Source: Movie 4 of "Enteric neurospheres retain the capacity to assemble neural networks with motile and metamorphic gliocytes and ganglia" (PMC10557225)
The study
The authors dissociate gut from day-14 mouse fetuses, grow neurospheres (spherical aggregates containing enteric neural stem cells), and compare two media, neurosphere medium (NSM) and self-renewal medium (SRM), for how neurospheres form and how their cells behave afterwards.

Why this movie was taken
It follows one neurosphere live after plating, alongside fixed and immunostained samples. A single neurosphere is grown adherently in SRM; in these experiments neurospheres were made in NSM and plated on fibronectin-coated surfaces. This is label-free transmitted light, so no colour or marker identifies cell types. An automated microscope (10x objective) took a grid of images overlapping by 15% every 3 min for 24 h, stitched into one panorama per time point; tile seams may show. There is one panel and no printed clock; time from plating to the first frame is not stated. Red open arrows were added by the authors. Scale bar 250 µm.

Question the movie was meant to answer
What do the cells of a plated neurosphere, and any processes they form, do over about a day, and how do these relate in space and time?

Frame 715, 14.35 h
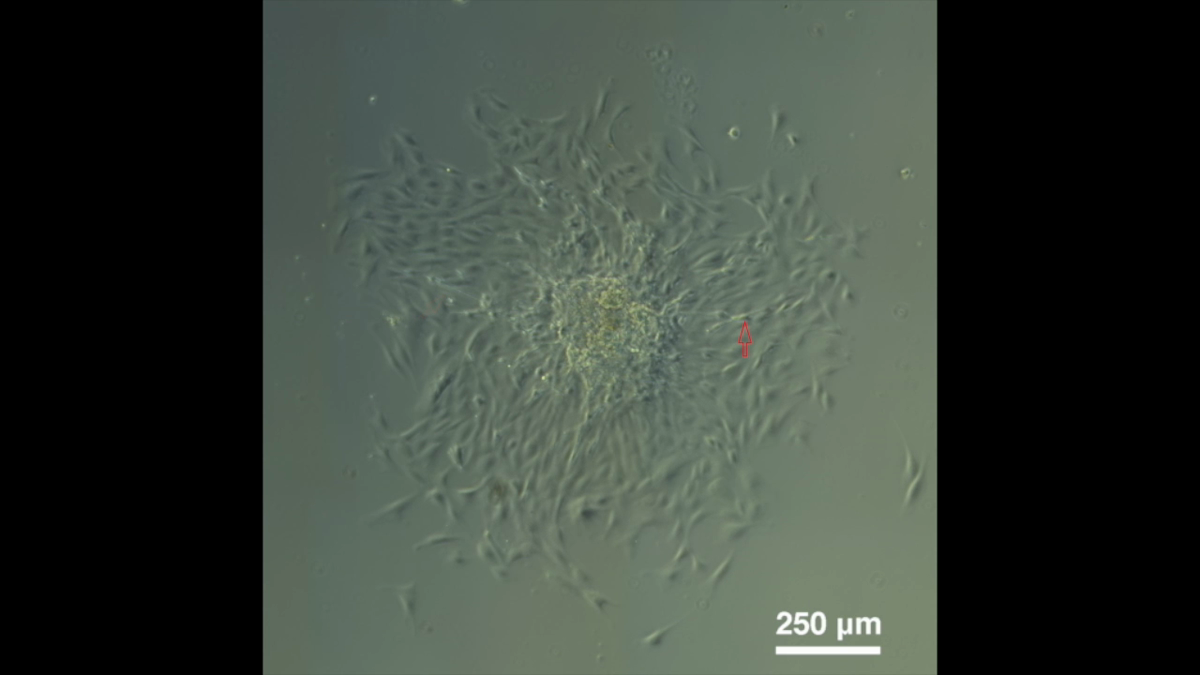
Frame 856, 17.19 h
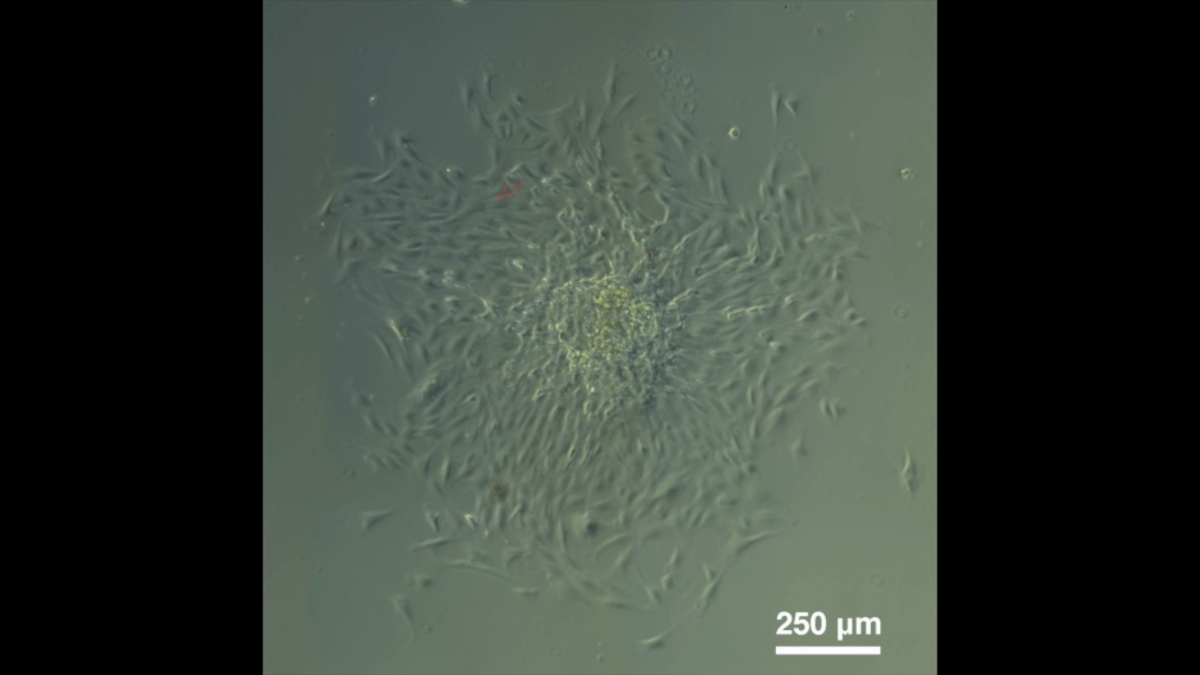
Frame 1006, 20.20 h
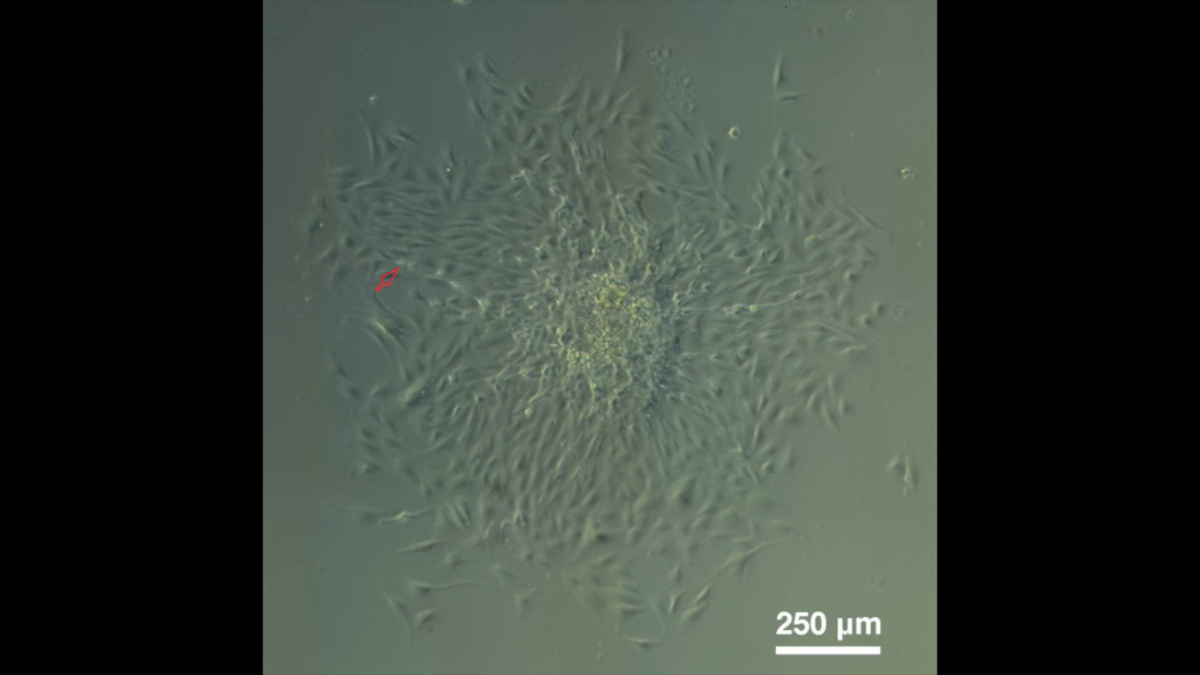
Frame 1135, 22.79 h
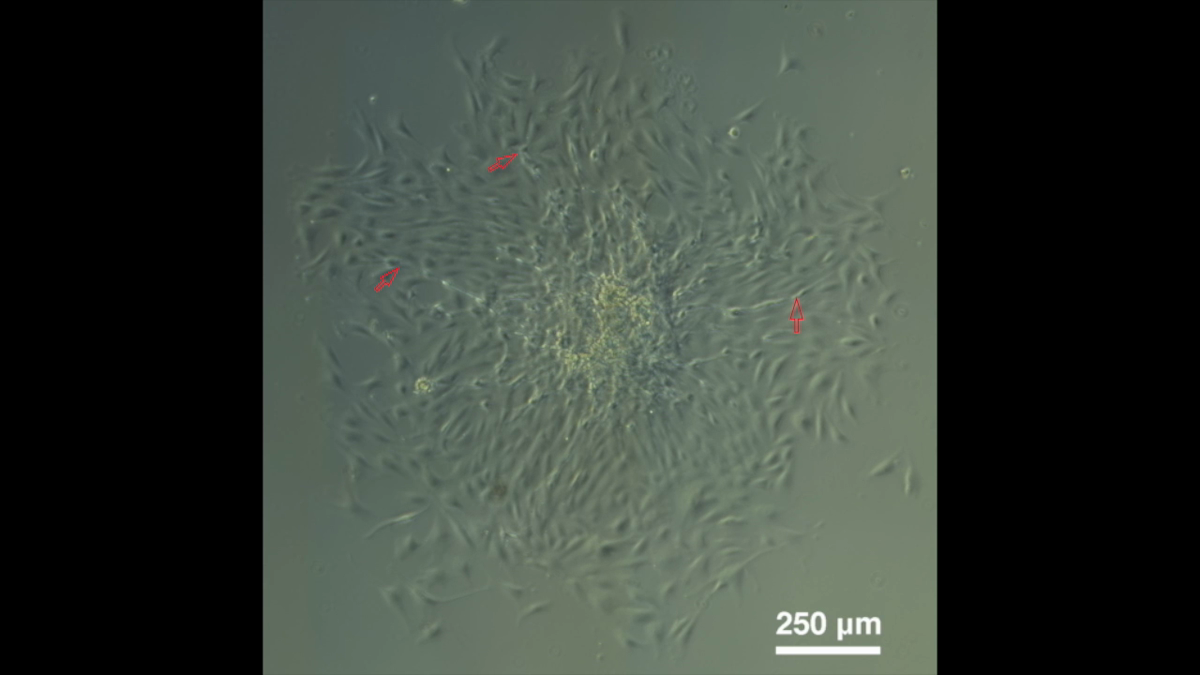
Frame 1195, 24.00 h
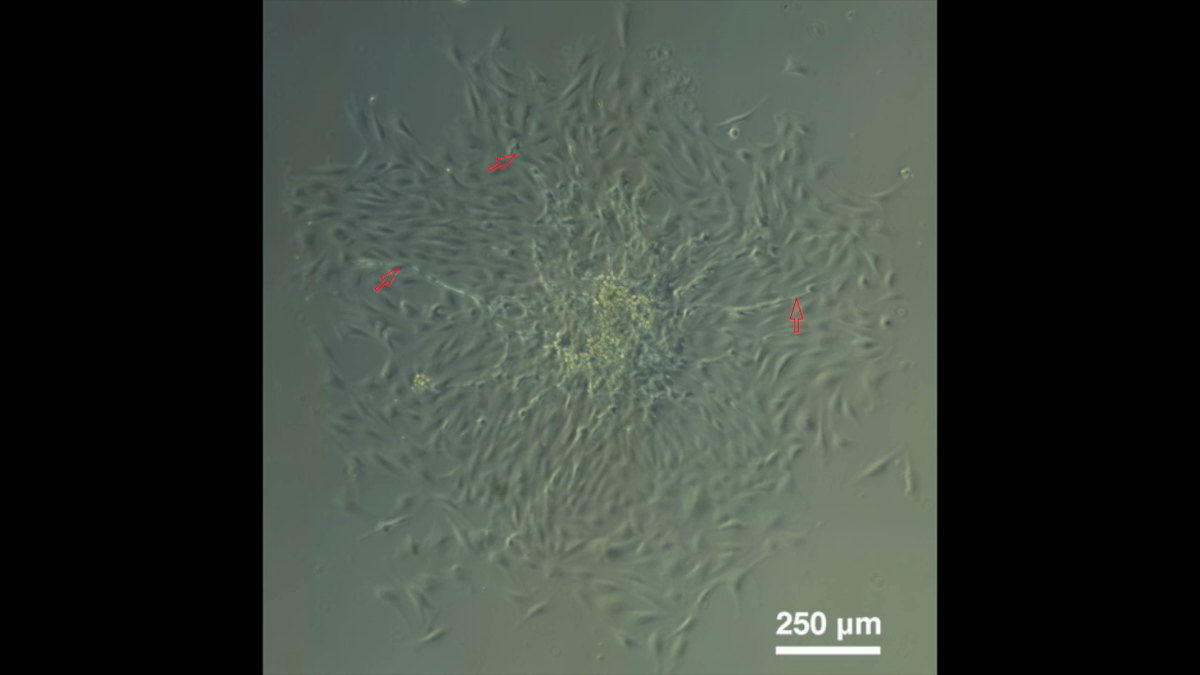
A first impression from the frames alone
A beaded strand draws straight as its outer cells move out, suggesting towing rather than tip-led growth. Seen: the line near the gap is a beaded row that becomes thin and nearly straight (about 170 µm) from about 23.4 h, while its outermost bodies advance some 60 µm. On the opposite flank the core-side line persisted for hours before a new outer segment appeared from about 19 h. Established: neurites can lengthen under tension as their targets move (towed growth). Inference: cells that have already left may pull out connections to the core, so the connection would be made first and lengthened afterwards. A growth cone or cell chain advancing by itself remains possible, and focus may affect how straight the line looks.

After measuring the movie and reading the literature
Gut neurosphere strand lengthens; pulling is not shown
One beaded strand running out of a plated gut neurosphere lengthens as its outer bodies move away, but a straight thread was already there about nine hours before the reported straightening, so the movie does not show that outer cells pull it out rather than crawl along it as a chain.

Cause is untested here: towing needs cutting, a membrane label or a myosin block, none possible on this file. All below concerns one strand, of three author-marked sites, in one unlabelled movie.

Cells spread from a plated fetal-gut neurosphere, and a beaded strand links its core edge to outlying bodies. The first reader proposed that outer cells pull this strand straight from about 23.4 h.

The movement is real. Four of four tracked bodies move outward between 22.0 and 23.6 h, by 10, 24, 30 and 36 µm from inside to outside, and the chord from the core-edge body to the second body beyond it grows from 118 to 147 µm between 19.1 and 23.5 h. Debris is still, and neighbouring cells move more slowly, 6-8 against 14-20 µm/h in the last hour.

The late onset of straightness is not real. A thin straight thread of 115-123 µm is present at 14.4-15.7 h. At 14.5-15.5 h at most 3% of random same-length paths are as straight. The line bends around 17 h and then stays at 0.97-0.99 from 17.5 h without a step at 23.4 h. What does change late is continuity: the inner line is interrupted at 21-22 h and unbroken at 23-24 h, while one bright feature runs out from the core edge at about 53 µm/h. Slight sharpening in two control windows may contribute.

Against a simple pulled string, one of two bodies on the early thread shifted towards the core, by 40 µm on ridge following or at least 23 µm on point tracking, while the other went outward. No consistent outer-first delay was found. In favour of pulling, displacement increases outward, segments lengthen, inner and outer speeds rise together, and the inner feature is not clearly faster than the outermost bodies. Nor can I prove that the 14.4 h thread is the same one at 24 h. I favour chain-like advance along an existing process (about 55%), with towing at about 20%.

Of two other movies, neither shows the event; Movie 5 shows already straight bundles bearing cells. The source paper says glia lead neurite outgrowth in this movie and shows glia attached along straight neurites; Fig. 6 adds no kinetics. Live imaging in gut explants had already shown crest cells leading, neurites following as substrate, and cells reversing in strands. Axon lengthening by departing cell bodies is known in zebrafish. The secure part is therefore ordinary; the towing idea remains open but unsupported.

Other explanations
1. Towing by outer cells, about 20%, cause untested. For: connection precedes part of the lengthening; displacement grows outward (10, 24, 30, 36 µm, 4 bodies); segments lengthen 22-23.5 h (85 to 93, 47 to 54, 99 to 105 µm); B3 and B1 speeds correlate, r 0.83 at zero lag; late continuity of the line coincides with B3's fast phase. Against: straight hours earlier; strain not uniform; no consistent outer-first delay (B3-B1 -0.12 h, B3-B2 +0.9 h; weak, 1 strand); 1 of 2 bodies went coreward.
2. Tip-led neurite growth, about 15%. For: 1 fast feature on the right strand. Against: outer cells already lie ahead on both flanks; no growth cone resolved, but 2.4 µm/px could not show one.
3. Focus or contrast as sole cause, about 5%; remaining 5% other. For: sharpness also rises in 2 control windows. Against: body displacements and the early thread are not focus effects.

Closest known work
Nearest, opened: PMC4101823, enteric neural crest cells in gut explants. Same: cells lead, neurites follow and serve as substrate; cells in a strand go both ways and can reverse; neurites advance with chains. Differs: photoconvertible label, explants not plated neurospheres; towing not addressed in the passages read.
PMC5561127 (opened): zebrafish olfactory placode, axons lengthen as cell bodies move away from anchored tips; labels and laser ablation; the mover is the neuron's own soma.
Not opened, search openings only: PMC4532915, PMC4547500, PMC7780124 (tension or stretch growth of axons).
What is left as new: only an unlabelled single example in a plated neurosphere; no new mechanism shown.

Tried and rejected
Drift or stitching. Focus as sole cause. Late onset of straightness (with random-path control). Outer-first lag: inconsistent.
Failed measurements: point tracker lost the late inner body and B3 in the last 20 min; ridge follower lost B2 throughout, B1 after 23.3 h and the outward-going body at 15-19 h, each switching to a neighbour. Those parts are not used. My first statement that inner material outruns all beads was withdrawn. Movies 2 and 6 not opened (NSM sphere fusion; a focus sweep).

